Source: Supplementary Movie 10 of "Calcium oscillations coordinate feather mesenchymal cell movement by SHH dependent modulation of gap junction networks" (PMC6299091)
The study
The authors culture dorsal skin from chicken embryos, in which feather buds keep developing, and study calcium signals, ion channels and cell movement in the buds.

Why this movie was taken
It tests for functional store-operated (CRAC) calcium channels. An intact H&H stage 35 skin explant carries a virus encoding GCaMP6s (green, brighter when calcium rises) and mCherry (red, a reference for uneven expression). The skin was bathed for 30 min in calcium-free solution with thapsigargin, which blocks the ER calcium pump and empties ER stores; 2 mM calcium solution was then perfused. Bath exchange takes up to 2 min. Left: apparently the green and red channels merged. Right: apparently the GCaMP6s/mCherry ratio in pseudocolour. Printed text names the solution ("0 Ca/Thap" in both first and last frames); the clock runs from 00:00 to 10:58, presumably min:s. Confocal, 38.5 °C. Scale bar 50 µm.

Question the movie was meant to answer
Does cytoplasmic calcium change when the bathing solution is changed after store depletion, and if so, when and in which parts of the bud?

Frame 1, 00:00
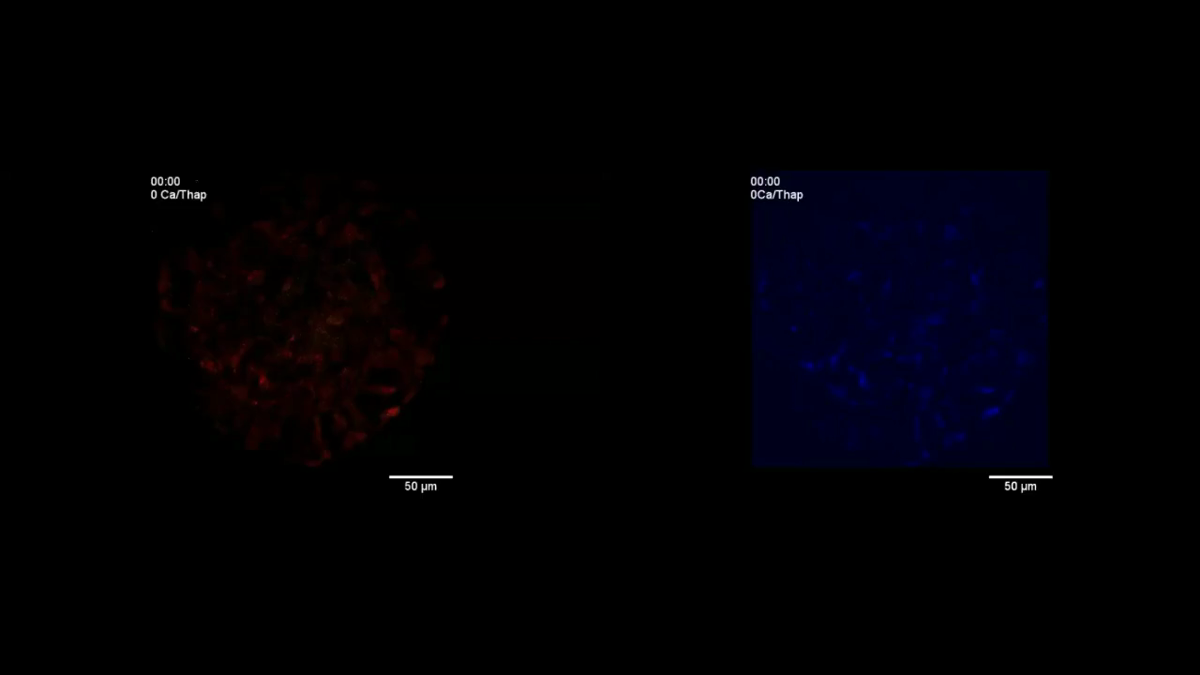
The feather bud here is a dome of skin, an epithelium over a packed mesenchymal core, and virus-infected cells show up through mCherry across a rounded area a little over 200 µm wide. Many are irregular or elongated and are probably mesenchymal, though no marker here identifies cell type.

Such cells normally keep cytoplasmic calcium near 100 nM, with SERCA pumps loading the ER and plasma-membrane pumps exporting the rest. In other cells, ER depletion makes the sensor STIM cluster beneath the plasma membrane and open Orai, the pore of the CRAC channel. Thapsigargin blocks SERCA, so the stores should have leaked empty during the 30 min soak, and the released calcium should have been pumped out. Any CRAC channels would then be open with no calcium outside to carry inward. Restoring 2 mM calcium tests for that entry route.

At this point the bud's cytoplasmic calcium appears uniformly low: mCherry shows that cells are present and expressing, while GCaMP6s is barely detectable beyond a faint trace near the centre, and the ratio sits at the bottom of its scale. The slightly higher ratio in scattered cells need not mean more calcium, since dim signals make ratios unreliable. Store depletion itself is inferred, as the ER is not imaged.

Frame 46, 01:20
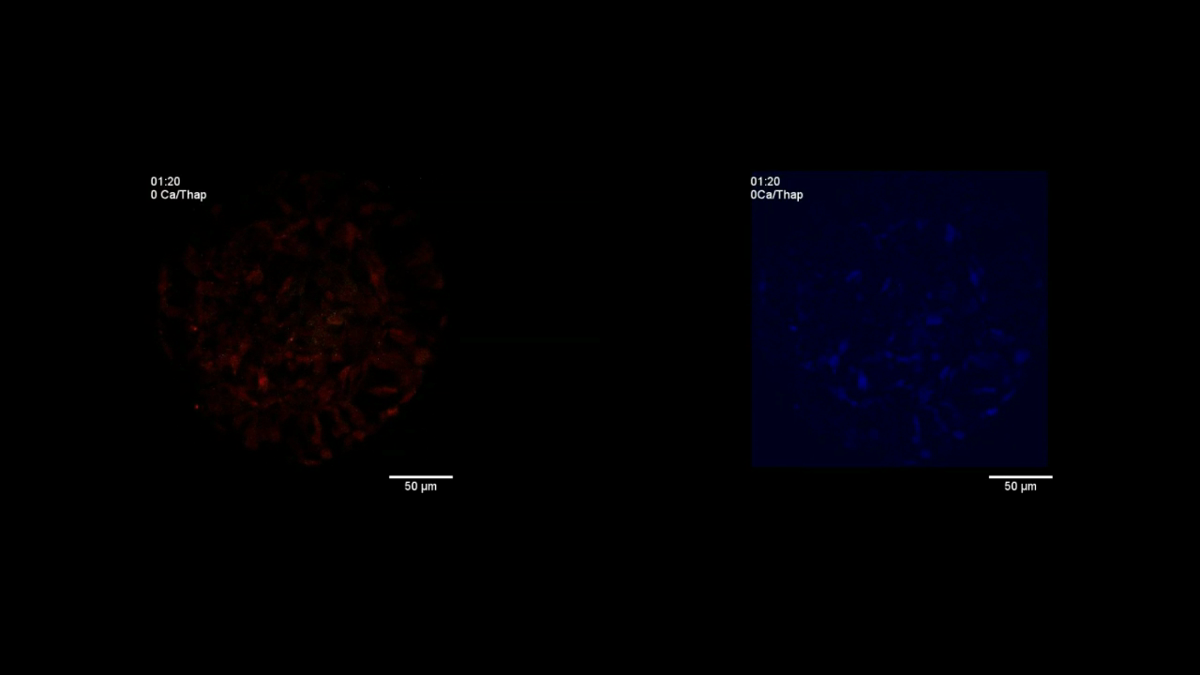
The bud's cells hold their cytoplasmic calcium low and steady through these 80 s in calcium-free solution with thapsigargin. GCaMP6s stays barely detectable, the ratio stays at the bottom of its scale, and no cell flashes or passes a wave to its neighbours. A few cells near the bud margin fade while others nearby become clearer, but mCherry also changes there, so a slight focus or tissue shift explains this better than calcium signalling.

The flat baseline suggests that any large release caused by thapsigargin is over. The small leak still leaving the ER, if any, is probably matched by export across the plasma membrane. The quiet fits emptied stores with no calcium outside to enter, but it cannot prove depletion, since resting cells with full stores could look the same. It does give a stable reference: a later rise on calcium return would not simply continue an upward drift.

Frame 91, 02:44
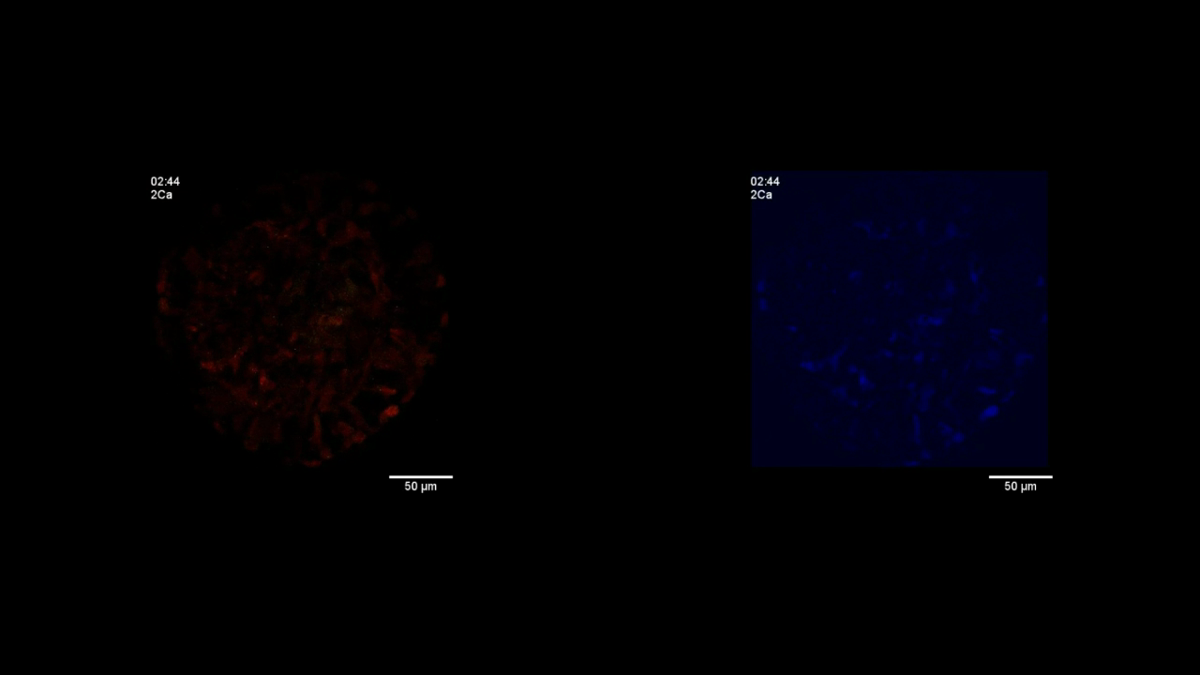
The bud's cells still hold their cytoplasmic calcium low, although the perfusion switched to 2 mM calcium between 01:48 and 02:02. Some 40 to 55 s after the switch, GCaMP6s remains barely detectable and the ratio stays at the bottom of its scale, with no flash or wave. One cell at the bud margin looks clearer in the ratio, but its mCherry brightens too and neighbouring cells fade or reappear, so a small shift of tissue through the focal plane is likelier than calcium entry.

This silence does not yet argue against CRAC channels. Bath exchange takes up to 2 min, and calcium must then diffuse between packed cells, perhaps past an epithelial barrier, before reaching any open pores. Entry may also have begun at a rate that the plasma-membrane pumps can match, or below what GCaMP6s can report. The lack of an immediate jump at the switch does suggest that changing the flow alone does not trigger a calcium signal.

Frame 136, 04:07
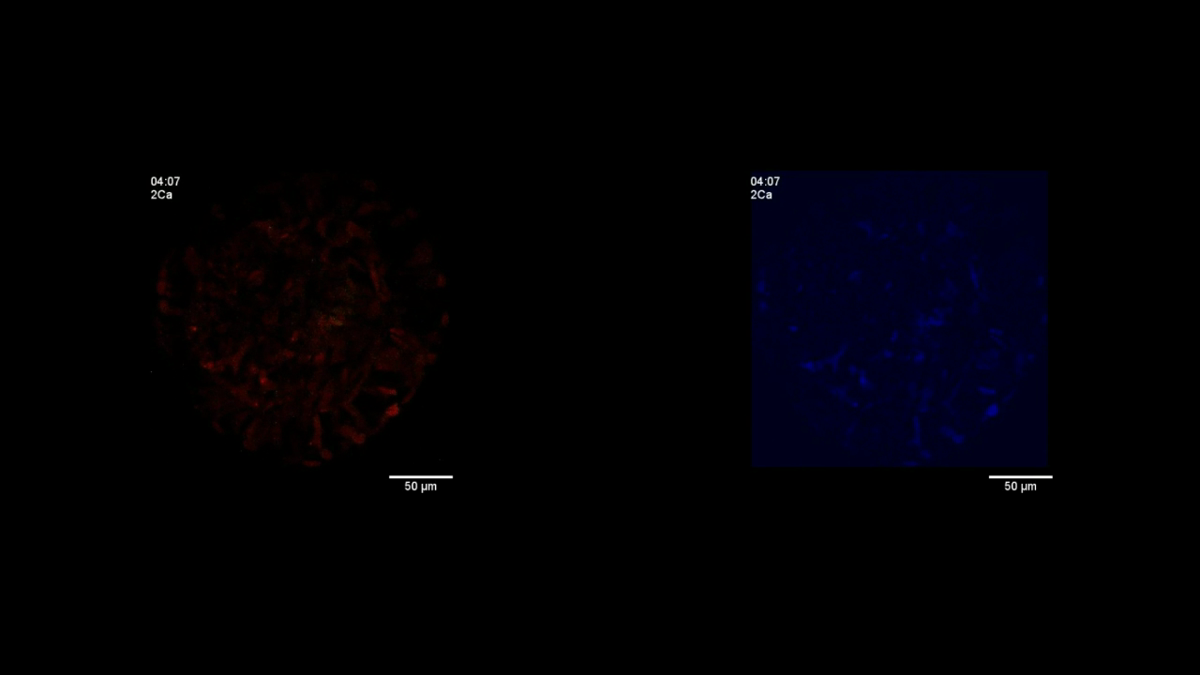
The bud's cells still show no rise in cytoplasmic calcium, a little over 2 min after the switch to 2 mM calcium. GCaMP6s stays barely detectable and the ratio remains at the bottom of its scale. The same few cells stand out throughout, and the brief changes in single cells are no larger than frame-to-frame flicker, so none counts as a calcium signal.

The silence now carries somewhat more weight, because the stated time for bath exchange has just run out. The sensor is unlikely to be the cause of the delay, since GCaMP6s in other cells responds within seconds. If CRAC channels are open, the remaining lag is probably calcium reaching cells inside the intact explant, or entry still slow enough for plasma-membrane pumps to match. Absent or few channels would look the same so far; the next minutes should help separate these possibilities.

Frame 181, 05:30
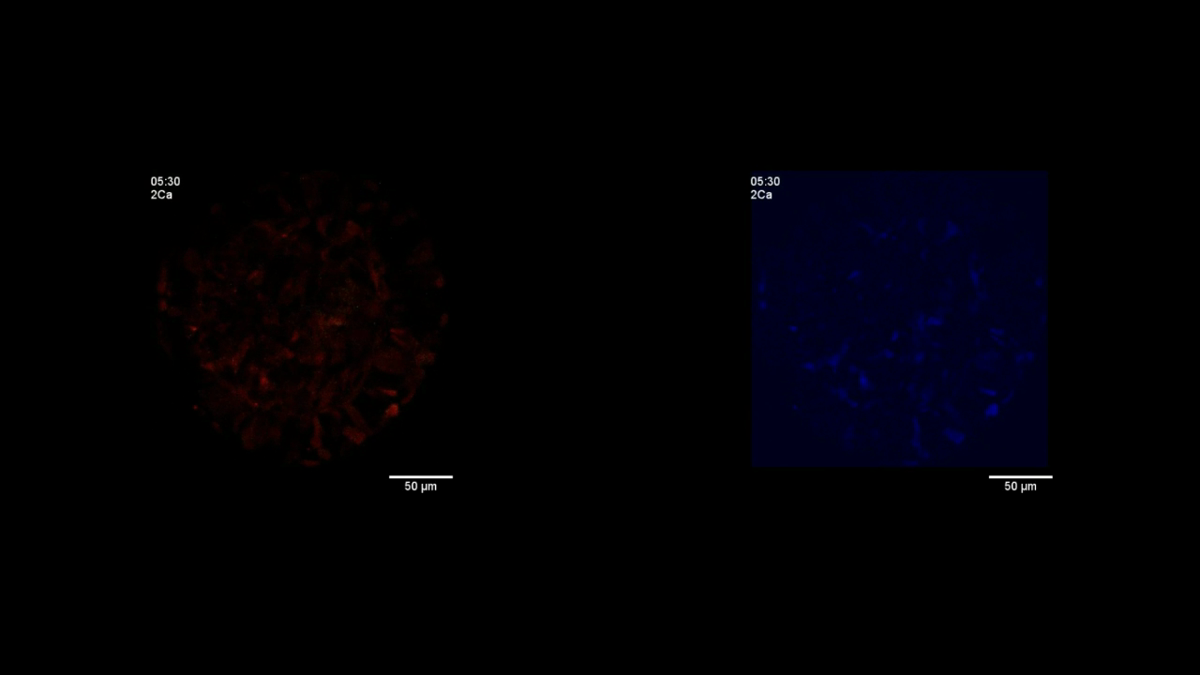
The bud's cells still keep cytoplasmic calcium low about 3.5 min after the switch to 2 mM calcium. GCaMP6s remains barely detectable, with its faint central trace no stronger than before, and the ratio stays at the bottom of its scale. The same scattered cells stand out, with only flicker and no shared rise or wave.

Bath exchange should have finished over a minute ago, so it no longer explains the silence well. Free diffusion across about 100 µm of tissue would probably add only around a minute, although an epithelial barrier or calcium binding to matrix could slow it further. The stores are unlikely to have refilled: thapsigargin holds SERCA almost irreversibly in other cells, even if the drug is absent from the new solution. Any CRAC channels should therefore still be primed. Delayed calcium access remains possible, but little or no CRAC entry in these cells is now a stronger contender, as is entry that export still matches.

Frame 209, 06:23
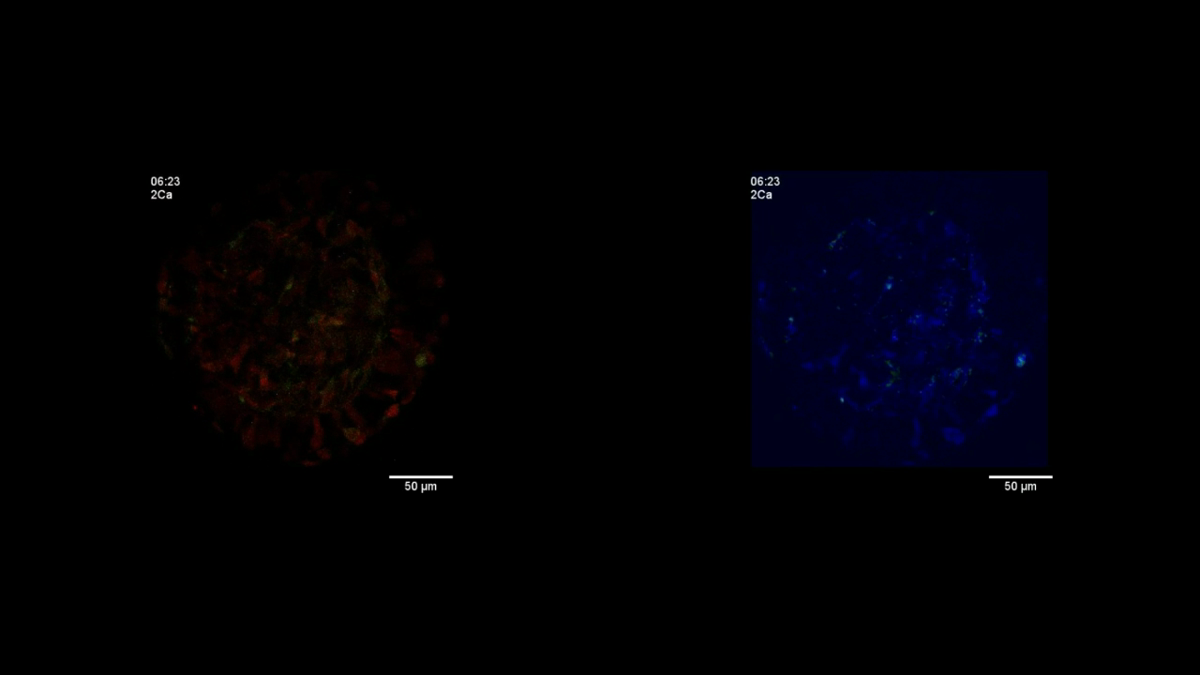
The bud's cells are now starting to raise cytoplasmic calcium, about 4 min after the switch to 2 mM calcium. GCaMP6s leaves its baseline in a few separate cells from about 06:01, near the centre and at the margin, and by 06:23 more have joined, including cells along a curved band inside the bud outline. mCherry in these places does not brighten to match, so focus shift does not explain the rise. The strongest ratio is in one marginal cell, while many mCherry-bright cells remain low; fine specks where mCherry is dim are less reliable.

This is what calcium entry through primed CRAC channels should look like, and it weakens my 05:30 leaning toward little or no entry. The delay was probably slow calcium access, or entry that export matched until now; bath exchange alone seems too quick, since in the authors' KCl movie a similar bud begins to respond about 1 min after its solution change. Scattered onsets argue against one wave from a single source, and the curved band may be a layer that calcium reaches earlier. Without a channel blocker, other calcium-permeable channels remain possible.

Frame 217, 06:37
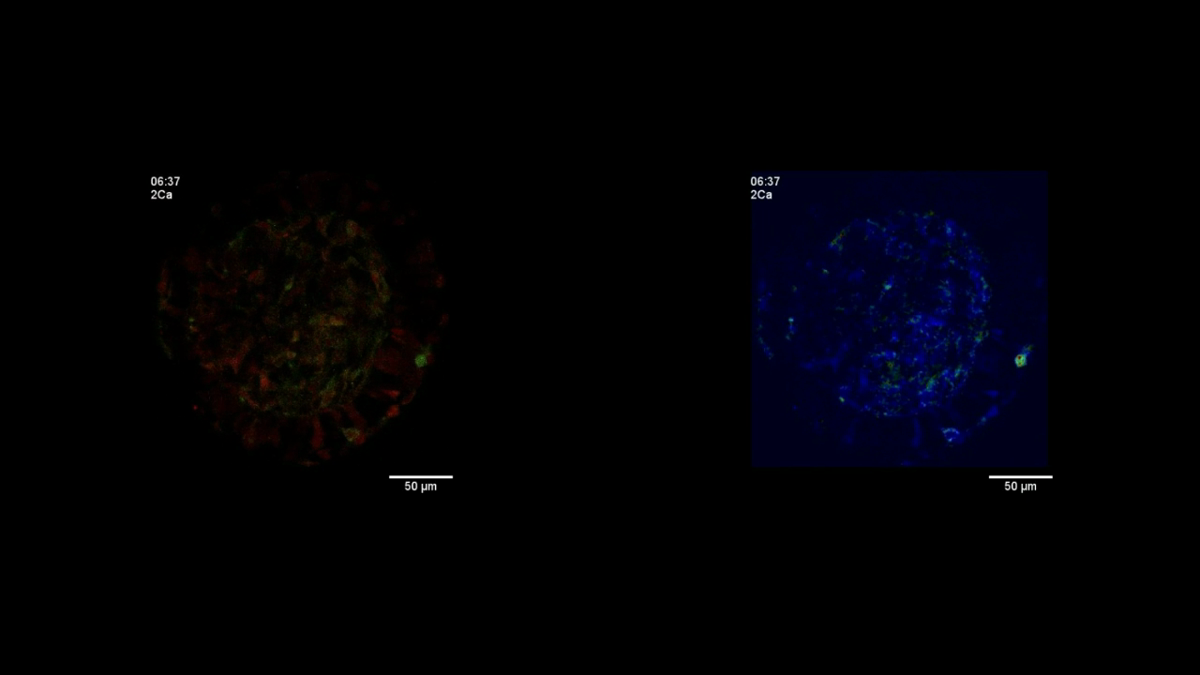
The bud's cells are now recruiting quickly into the calcium rise: in 14 s it goes from scattered cells to much of the inner bud, mostly toward one side. The curved band fills in and the marginal cell climbs furthest on the ratio scale, followed by part of another marginal cell. GCaMP6s itself brightens in these places, so the rise is not just mCherry dimming, though the finest specks remain unreliable.

Early responders mostly stay raised while others join, which looks like sustained entry outrunning export rather than brief release from stores. With SERCA blocked, cells should have only plasma-membrane pumps and mitochondria to clear it, so primed CRAC channels fit well. Many mCherry-bright cells outside the band remain low, so inward diffusion from the bud's edge alone explains the pattern poorly. Calcium may arrive by another route, or these cells may have fewer channels or stronger export. Recruitment spreads patchily, without a clear wavefront.

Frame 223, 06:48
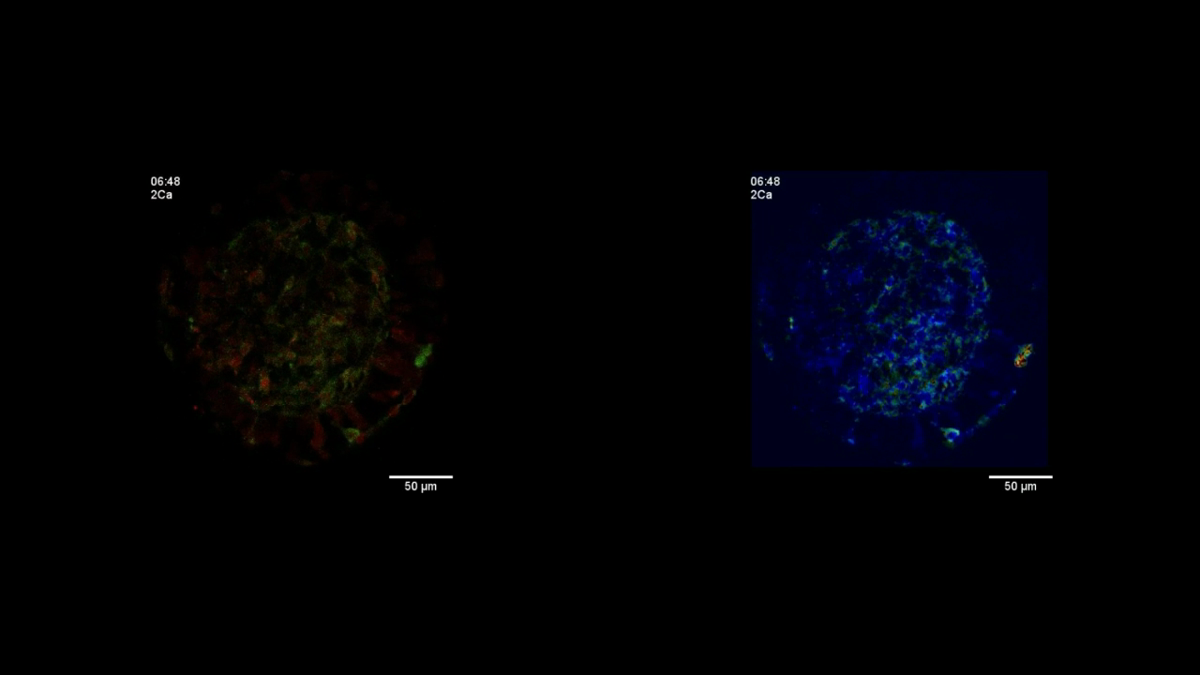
The bud's inner cells continue to gain calcium together: over 11 s the raised patches join into a network across most of the core, strongest on the side that led and still sparse on the other. The rise is steady, early responders stay raised, and GCaMP6s brightens without matching mCherry, all of which favours continuing entry over brief store release. The leading marginal cell nears the top of the ratio scale along its length, and the second marginal cell strengthens.

A tissue boundary now shows. The response largely stops at the core's rounded edge, while most mCherry-bright cells in the surrounding ring stay low. Their radial, column-like shapes suggest that the ring is epithelium and the core mesenchyme, with the thin marginal responders perhaps periderm. If so, the mesenchyme may have more CRAC channels or weaker export, or calcium may reach it through the explant's dermal side. The onset pattern cannot separate these, and the core's asymmetry could reflect either access or cell state.

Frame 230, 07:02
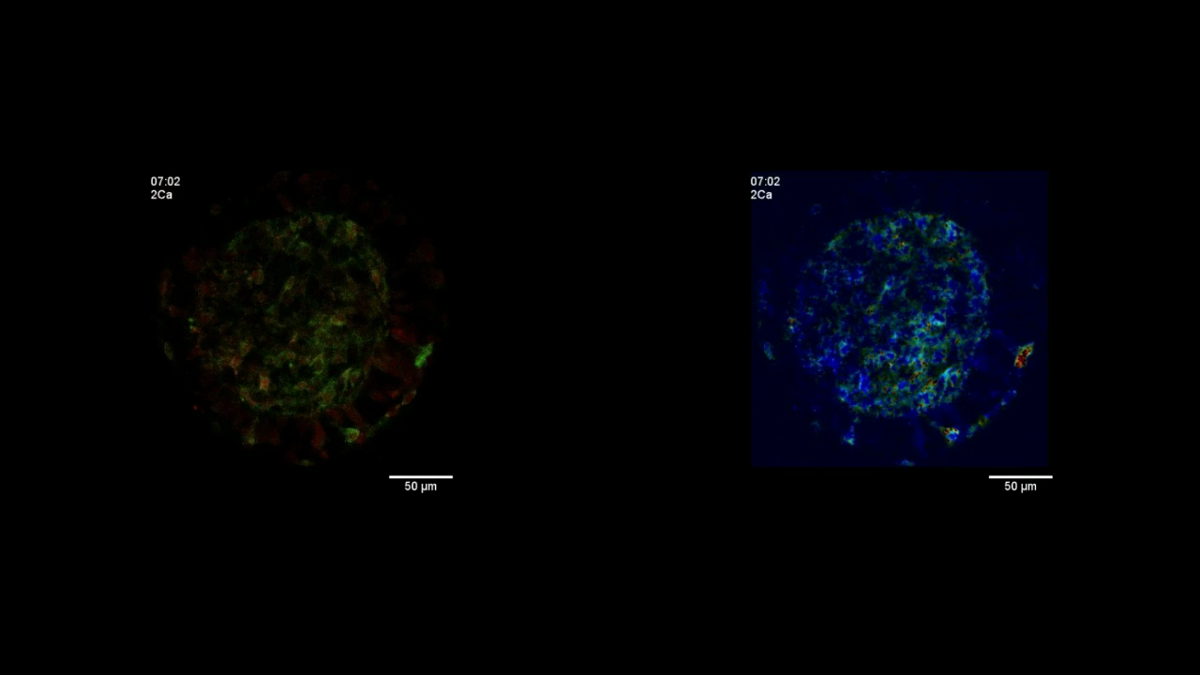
The bud's core cells are still gaining calcium, and the lagging side is now joining in. Over 14 s the ratio climbs steadily across the core, the side that led stays ahead, and raised patches spread into the sparse side without a clear front. Late cells joining while early ones keep rising favours differences in calcium access or entry rate over a core split into responders and non-responders. GCaMP6s brightens by about half on the lagging side and a third on the leading side, while mCherry changes by only a few per cent, so the ratio gain reports calcium.

The rise forms a mesh around low-ratio spots. These are probably nuclei, since GCaMP6s is usually largely kept out of them while mCherry enters, so a low spot need not be a low-calcium cell.

The second marginal cell now reaches the top of the scale in places. Many ring cells have brightened too, with GCaMP6s up to about twice its faint baseline, but they stay far below the core, so the tissue difference holds. No cell yet shows recovery, as expected if entry still outruns export.

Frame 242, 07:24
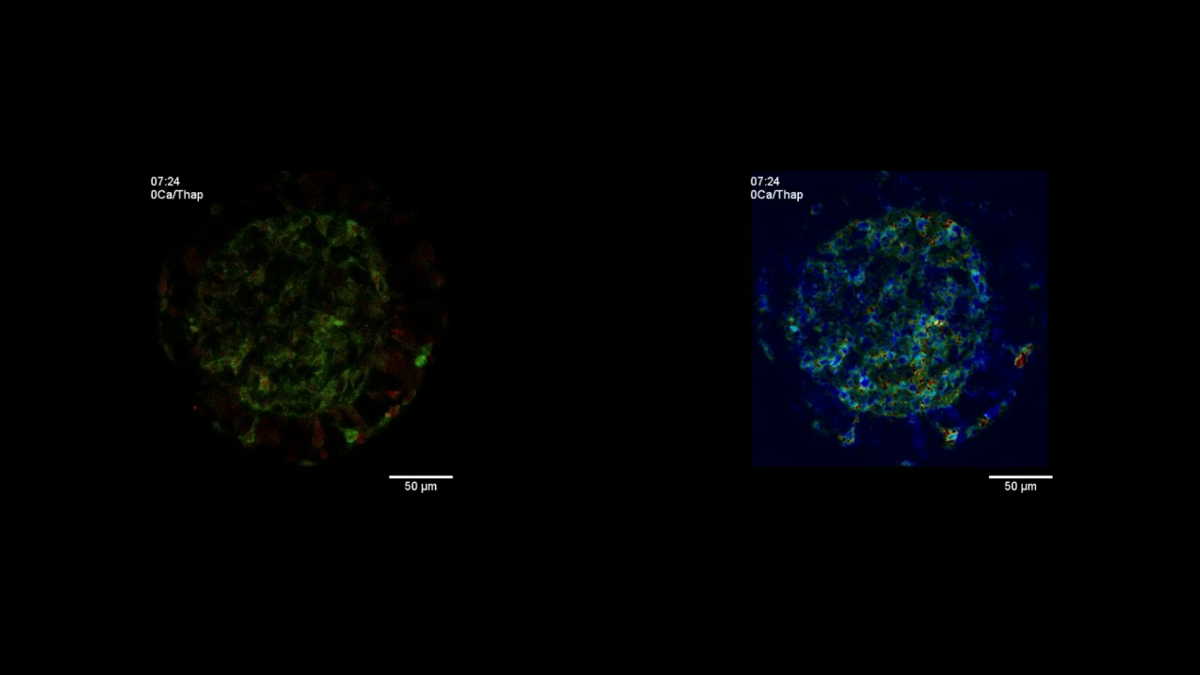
The bud's core cells keep gaining calcium even though the perfusion returned to calcium-free thapsigargin solution between 07:02 and 07:05. Over the next 20 s or so the mesh of high ratio thickens, the leading side reaches the top of the scale in many specks, and the lagging side fills in further. GCaMP6s brightens too, and a third marginal cell strengthens.

This need not contradict entry from outside. Bath exchange takes up to 2 min, and calcium already between the packed cells should keep feeding open channels until it washes out. The renewed thapsigargin is unlikely to drive the rise, which began earlier and continues without a step. If entry sustains it, calcium should fall after a lag.

More cells now appear as bright rims around low-ratio centres, supporting the reading of those spots as nuclei. The ring's cells keep rising too, later and much more weakly than the core, though light scattered from the core may add to their signal. The leading marginal cell has levelled off: its GCaMP6s is steady while its neighbours climb, so its entry and export may already balance, or its sensor may be near saturation.

